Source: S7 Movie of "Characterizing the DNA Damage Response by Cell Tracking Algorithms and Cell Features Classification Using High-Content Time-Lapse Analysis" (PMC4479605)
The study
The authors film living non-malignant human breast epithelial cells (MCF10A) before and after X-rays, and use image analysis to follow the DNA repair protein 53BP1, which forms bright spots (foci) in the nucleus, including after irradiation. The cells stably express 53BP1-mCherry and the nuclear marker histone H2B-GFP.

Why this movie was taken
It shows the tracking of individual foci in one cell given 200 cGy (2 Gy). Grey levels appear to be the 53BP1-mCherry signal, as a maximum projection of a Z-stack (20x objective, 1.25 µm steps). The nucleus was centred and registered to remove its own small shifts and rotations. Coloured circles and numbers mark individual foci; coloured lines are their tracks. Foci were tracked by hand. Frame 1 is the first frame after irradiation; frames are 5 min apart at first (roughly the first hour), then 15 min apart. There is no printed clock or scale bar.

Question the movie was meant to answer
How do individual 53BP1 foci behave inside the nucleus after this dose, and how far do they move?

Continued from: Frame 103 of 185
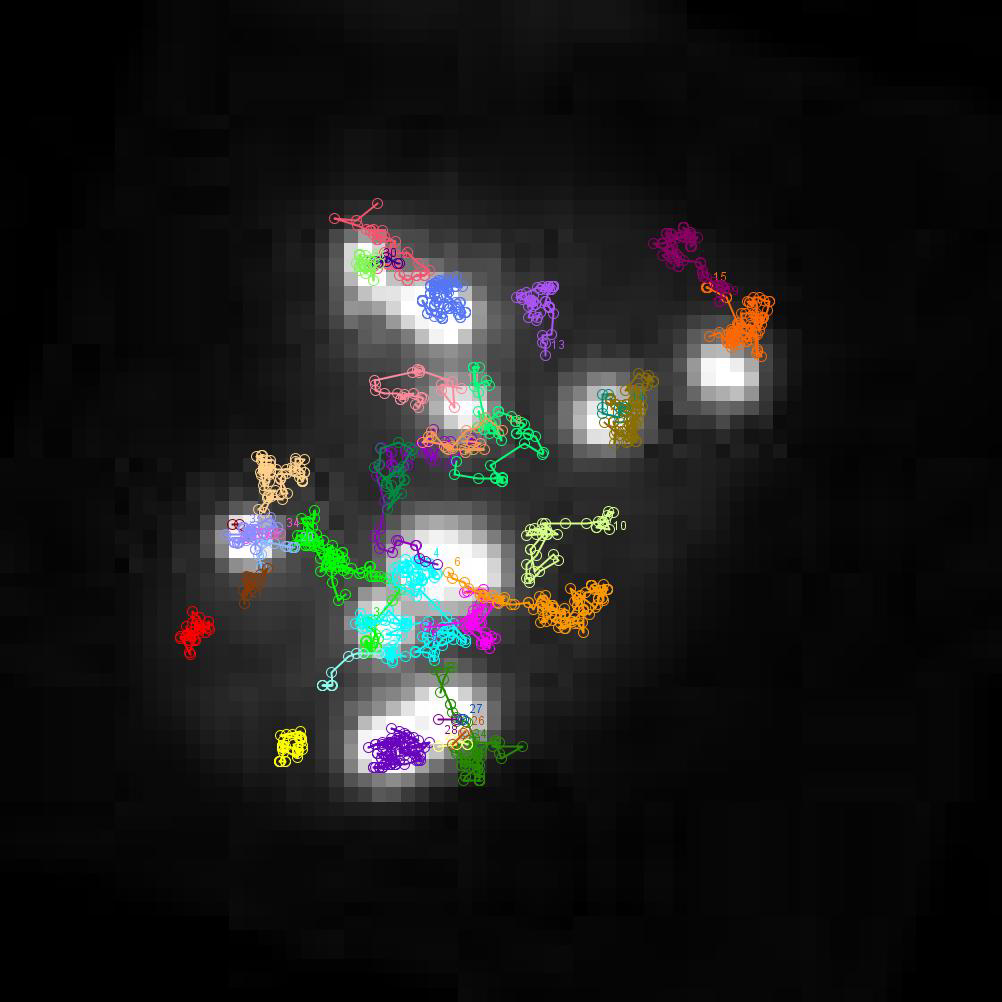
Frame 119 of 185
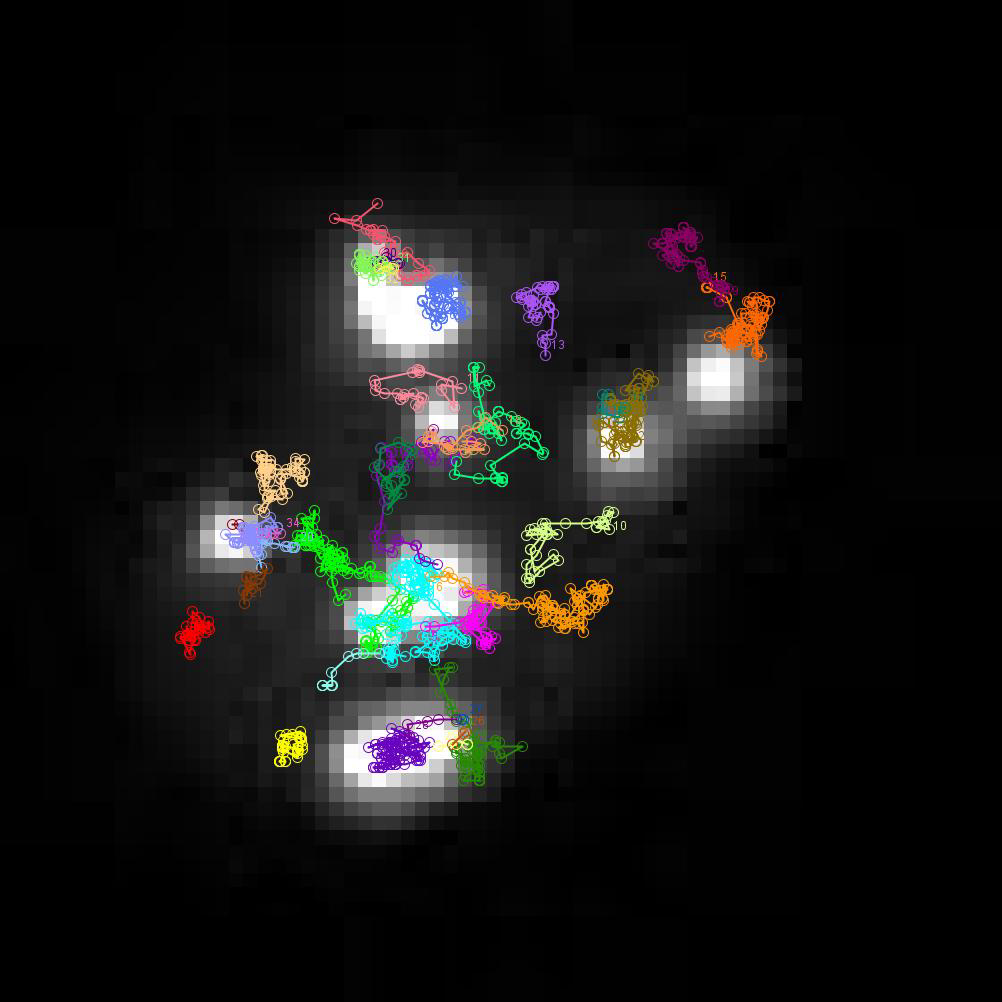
Over about four hours, this nucleus keeps its large 53BP1 domains and packs several closer together, with no marked domain clearly lost. Focus 3 rejoins 4 and 6 within the first 45 minutes and stays in their patch, although a lobe protrudes again toward 3 at the end, so distinct sites may remain inside. Foci 22 and 24 stay together for the whole interval, making chance contact less likely, though not proving fusion.

The 16/31 domain is more mobile. Its bright body stretches inward as 31 weakens, touches the central focus for a time, then draws back into a broad, compact mass, leaving the central spot separate and smaller. Soft damaged chromatin carried by local motion could do this, though depth overlap remains possible. Focus 12 wanders by less than a focus width, with no net move toward the nuclear centre, and stays bright.

About 27 hours after exposure, these few persistent domains probably mark slowly repaired or complex damage, or chromatin that retains 53BP1 after its breaks are rejoined.

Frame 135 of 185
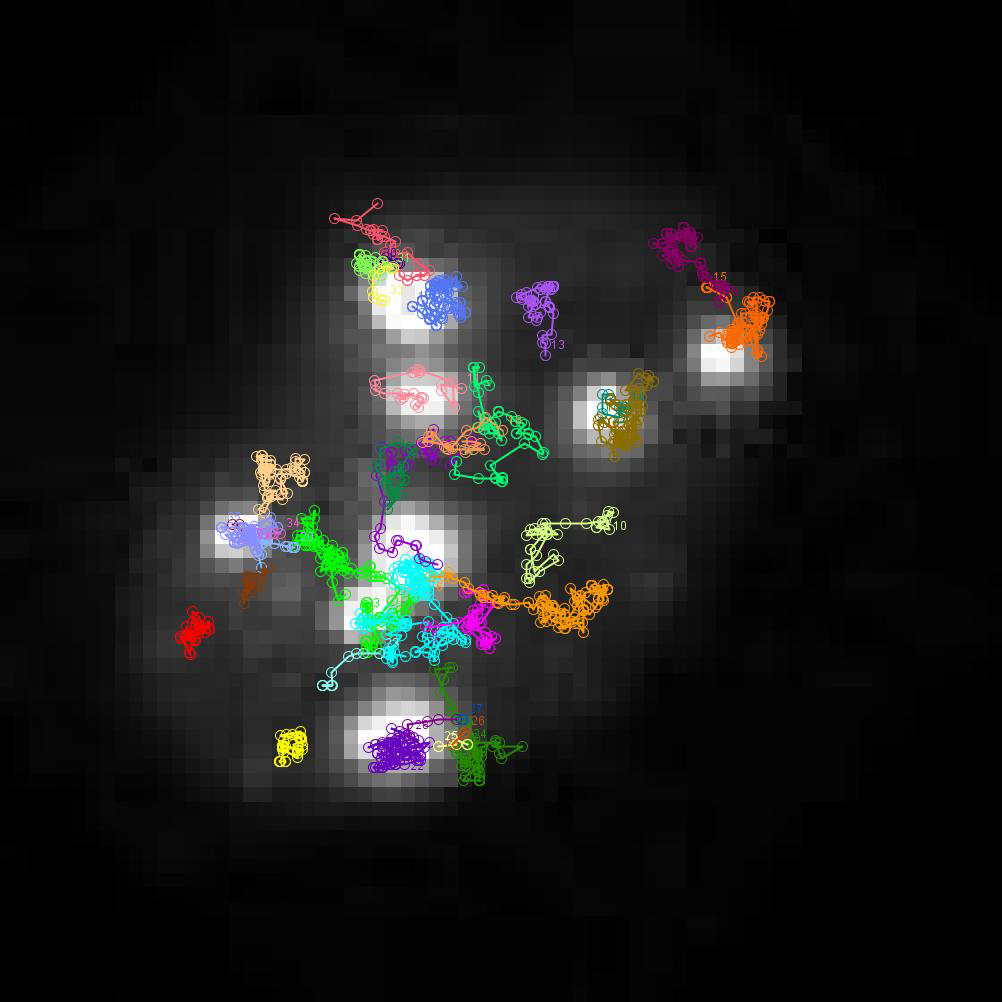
Over about four hours, this nucleus keeps its few long-lived damage domains but late on begins to shift 53BP1 from them back into the nucleoplasm. Over the last hour or so the pool brightens by about a quarter, and 12, the site at 34 and 15's neighbour each lose roughly a fifth to a quarter of their contrast against it in the same frames. Display scaling alone would not change that ratio, so bound protein is probably being released. Faint spots also appear in areas that had been clear, perhaps weak new damage or sites that newly attract the freed protein.

Release is not uniform. The central focus between 16 and 4 gradually enlarges, probably by recruiting protein, though a lobe from 16 or movement in depth could contribute, while 16 becomes smaller and 22/24 ends more compact. The patch at 3, 4 and 6 elongates and narrows at the waist, so two lobes stand out by the end. This supports distinct sites clustered inside it rather than complete fusion.

Most domains, including 12 and 15's neighbour, shift the same way late on, suggesting whole-nucleus movement or residual registration error more than independent chromatin travel.

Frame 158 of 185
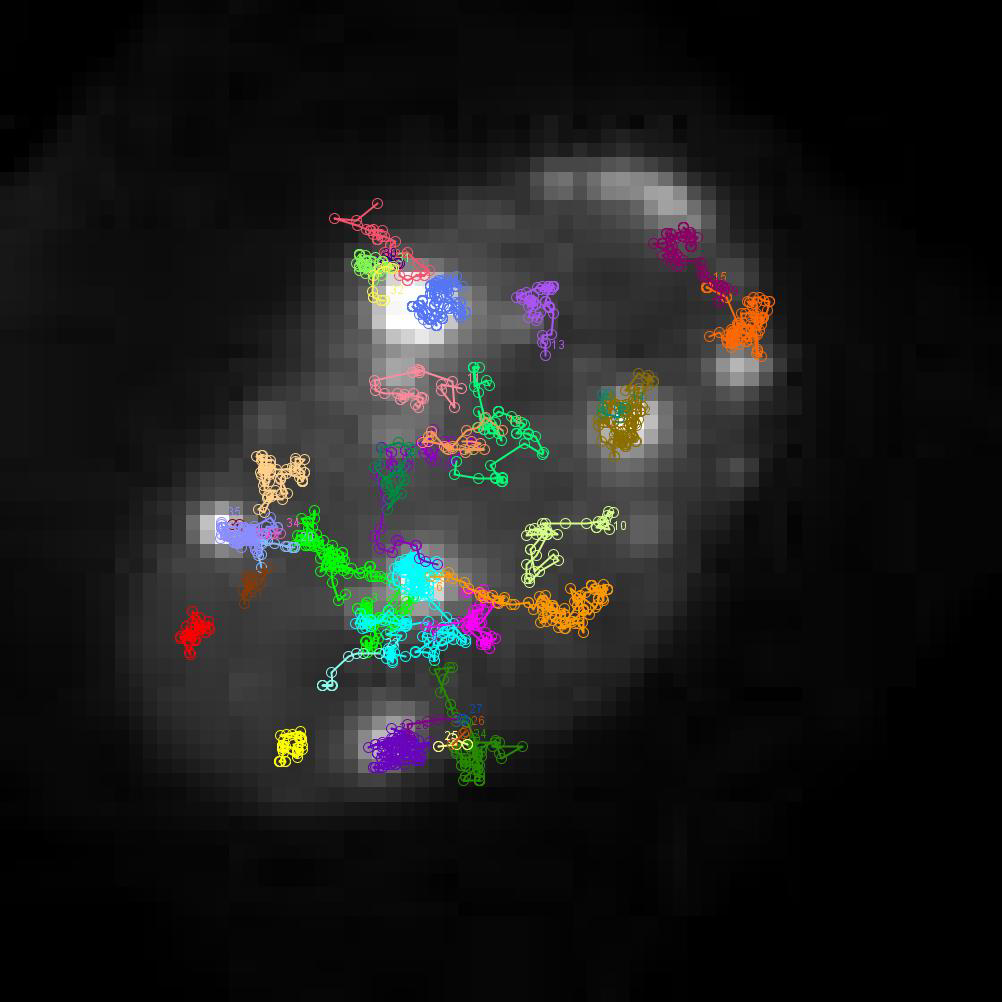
This nucleus is releasing 53BP1 from nearly all its large domains into the nucleoplasm over nearly six hours. The pool between foci brightens by about a third while the foci's share of the nuclear signal falls roughly threefold, and separate domains lose contrast against the pool in the same frames. Defocus is an unlikely cause, because small sharp spots appear meanwhile. The central focus goes first, fading almost in place over about three hours without joining 16 or 4. The patch at 3, 4 and 6 then weakens to a smaller spot at 4 and 6, 22/24 dims over the last two hours, and 15's neighbour drops in the last hour. Only 16 stays heavily loaded about 37 hours after exposure.

Such nucleus-wide release is hard to explain by independent breaks finishing repair at once. In other cells 53BP1 nuclear bodies dissolve in early to mid S phase [PMC5751214] and replicated chromatin recruits 53BP1 poorly [PMC8046418], so S-phase entry is one guess; nothing here reports the cell cycle.

At the nuclear edge beyond track 19, a spot extends within about an hour into an uneven arc lining the periphery, with small spots beyond 12. Probably several peripheral sites are gaining 53BP1, though a folded edge remains possible.

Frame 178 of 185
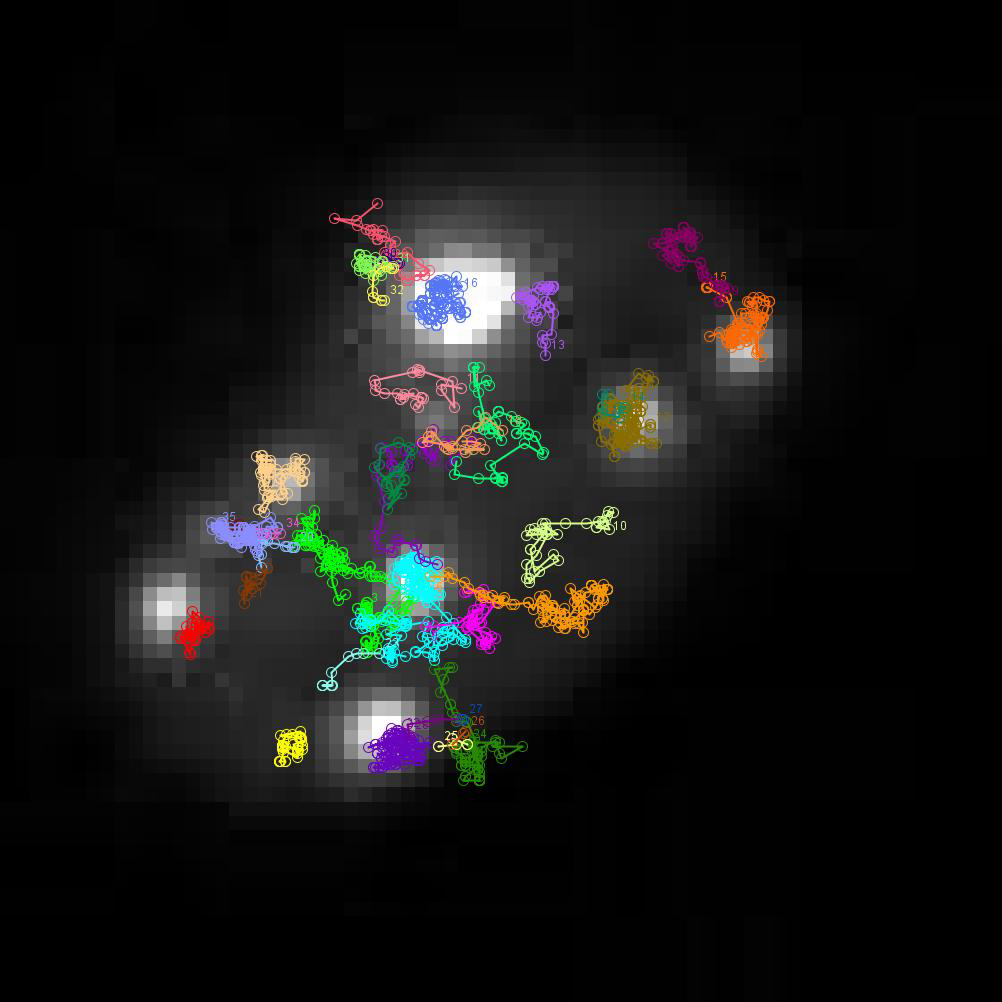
This nucleus reaches the low point of its 53BP1 release and then reloads its domains, over five hours ending about 42 hours after exposure. In the first two hours or so 12, 15's neighbour and the 4/6 site fade to about two or three times the pool or less, and foci hold under a tenth of the nuclear signal. Over the last two to three hours the pool dims again while 12, 22/24, 4/6 and 15's neighbour regain contrast almost where they had been. Their dimming was therefore probably reversible loss of 53BP1 binding, not finished repair. Focus 16 stays loaded throughout, broadens and shifts inward.

While the pool is brightest, the arc beyond 19 breaks into separate small spots within about an hour, others appear along the edge and near 13's old position, and nearly all are gone within another hour and a half. Short-lived peripheral foci fit this better than a folded edge; replication of peripheral chromatin is one guess.

The spot at 35 fades within about 45 minutes. A domain farther out, beside an early track that had ended, then appears, brightens strongly, dims and persists; new recruitment or displaced chromatin could explain it. A weaker spot also builds up inward of 35 during the last hour.

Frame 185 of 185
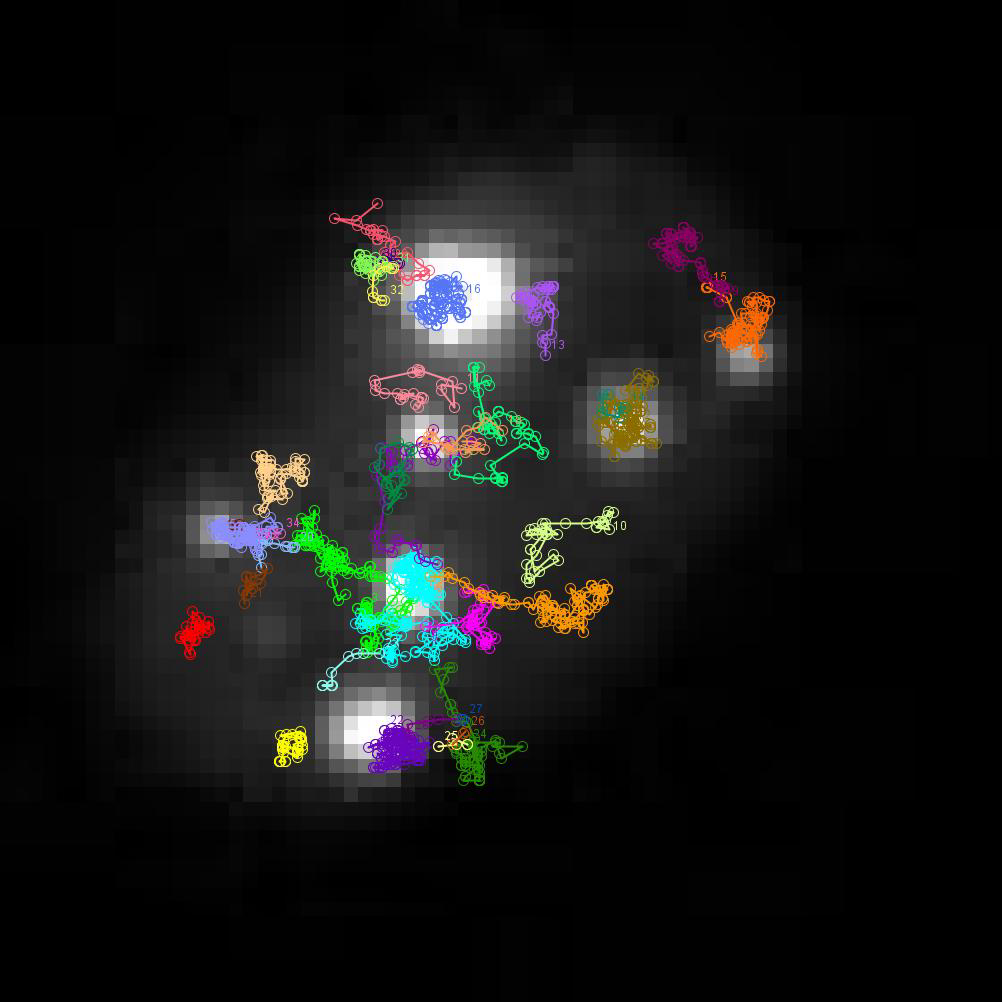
This nucleus keeps reloading its inner damage domains while it unloads the late one at its edge, about 44 hours after exposure. The domain beyond 35 holds for about half an hour, then fades within the next half hour and is gone by about an hour and a quarter, so it was transient. A spot returns at 35 during that fade, and the spot inward of 35 disappears about half an hour later. Repair with renewed recruitment could explain this, but so could chromatin at the edge changing depth or shifting between these positions.

The central focus between 16 and 4 also reappears and roughly doubles its contrast over about an hour and a half, so its earlier fade was probably not completed repair. Foci 16, 12, 22/24, 4/6 and 15's neighbour remain, likely unresolved damage or retained chromatin marks, and the foci again hold about a quarter of the nuclear signal.

Overall, most tracks end as tangles one or two focus widths across, fitting tethered chromatin; 16 spans about one width, whereas 6 spans about three, a fifth of the nucleus's length. The longer tracks partly reflect clustering, splitting, nuclear deformation and reassignment, so a lost spot alone does not prove repair.

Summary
Around DNA double-strand breaks, ATM signalling and histone ubiquitination are known to create chromatin domains that bind 53BP1, which favours end joining. After 2 Gy, this nucleus began with about nineteen marked foci. Over the first hour, 53BP1 loading strengthened some sites (6, 16, 22), and neighbours drew together (12/14, 7/8, 23 into 4). From about 3 to 12 h, the nucleus dismantled many domains. Foci 1 and 2 faded in place and the large domain at 13 collapsed, consistent with repair and 53BP1 release. Between about 12 and 23 h, surviving domains repeatedly clustered and separated: 3 joined 4 and parted from it, while 6 moved inward to join 4. From about 30 to 39 h, nearly all large domains except 16 gave up 53BP1: the nucleoplasmic pool brightened and the foci's share of nuclear signal fell from over a third to under a tenth, while small peripheral foci came and went. The pool then dimmed and domains refilled, several almost in place. About seven remained at the end, with 16 the most heavily loaded. They probably mark unresolved damage or retained chromatin marks. Loss of a focus alone does not prove repair.

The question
Partly answered. Most foci jostle within about one or two focus widths, as expected for tethered chromatin; 1 and 2 stay within one width, and 16 and 22 span about one (frames 30, 57 and 185). Some travel farther: 6 moves inward about two focus widths to join 4 (frames 80–103), and its whole track spans about three, a fifth of the nucleus's length; 24 moves outward (frames 30–36). Foci also appear, brighten, fade, cluster and split (3/4, frames 57–91). Absolute distances cannot be given without a scale. Projection hides depth, and nuclear deformation, registration error and track reassignment (15 onto 19; 17 by frame 54) inflate some paths. One nucleus without an unirradiated control cannot show that radiation causes this motion, and companion nuclei carried one to several 53BP1 bodies before exposure.

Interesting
First, nearly the whole nucleus released and reloaded 53BP1 between about 30 and 44 h, and many sites refilled almost in place. Independent repair events would not be expected to act together. In other cells 53BP1 bodies dissolve in early to mid S phase [PMC5751214] and replicated chromatin recruits 53BP1 poorly [PMC8046418], so passage through S phase is one guess. The change is clear, its cause is not, and a companion nucleus given 4 Gy shows no such collapse. Test with a PCNA or FUCCI reporter and γH2AX in many nuclei.

Second, the strongest late domain, 16, was among the weakest foci at the start and alone stayed heavily loaded through that release. Early brightness may therefore predict persistence poorly, perhaps because complex or heterochromatic damage accumulates 53BP1 slowly. Growth is clear, but its cause is uncertain, since 29 abutted 16 and may have joined it. Test with a heterochromatin marker and three-dimensional imaging.

Third, this nucleus showed no visible division over about 44 h, longer than a typical MCF10A cell cycle, and its projected area grew by about 30% within roughly 17 h. Persistent damage may delay the cell cycle while the nucleus grows or flattens. Over 9 h, one companion 2 Gy nucleus grew by about half, another only shrank and recovered, and two given 10 cGy changed little. Delay is a guess, and this cell may have been chosen for long tracking. Test with p21 staining and unirradiated controls.

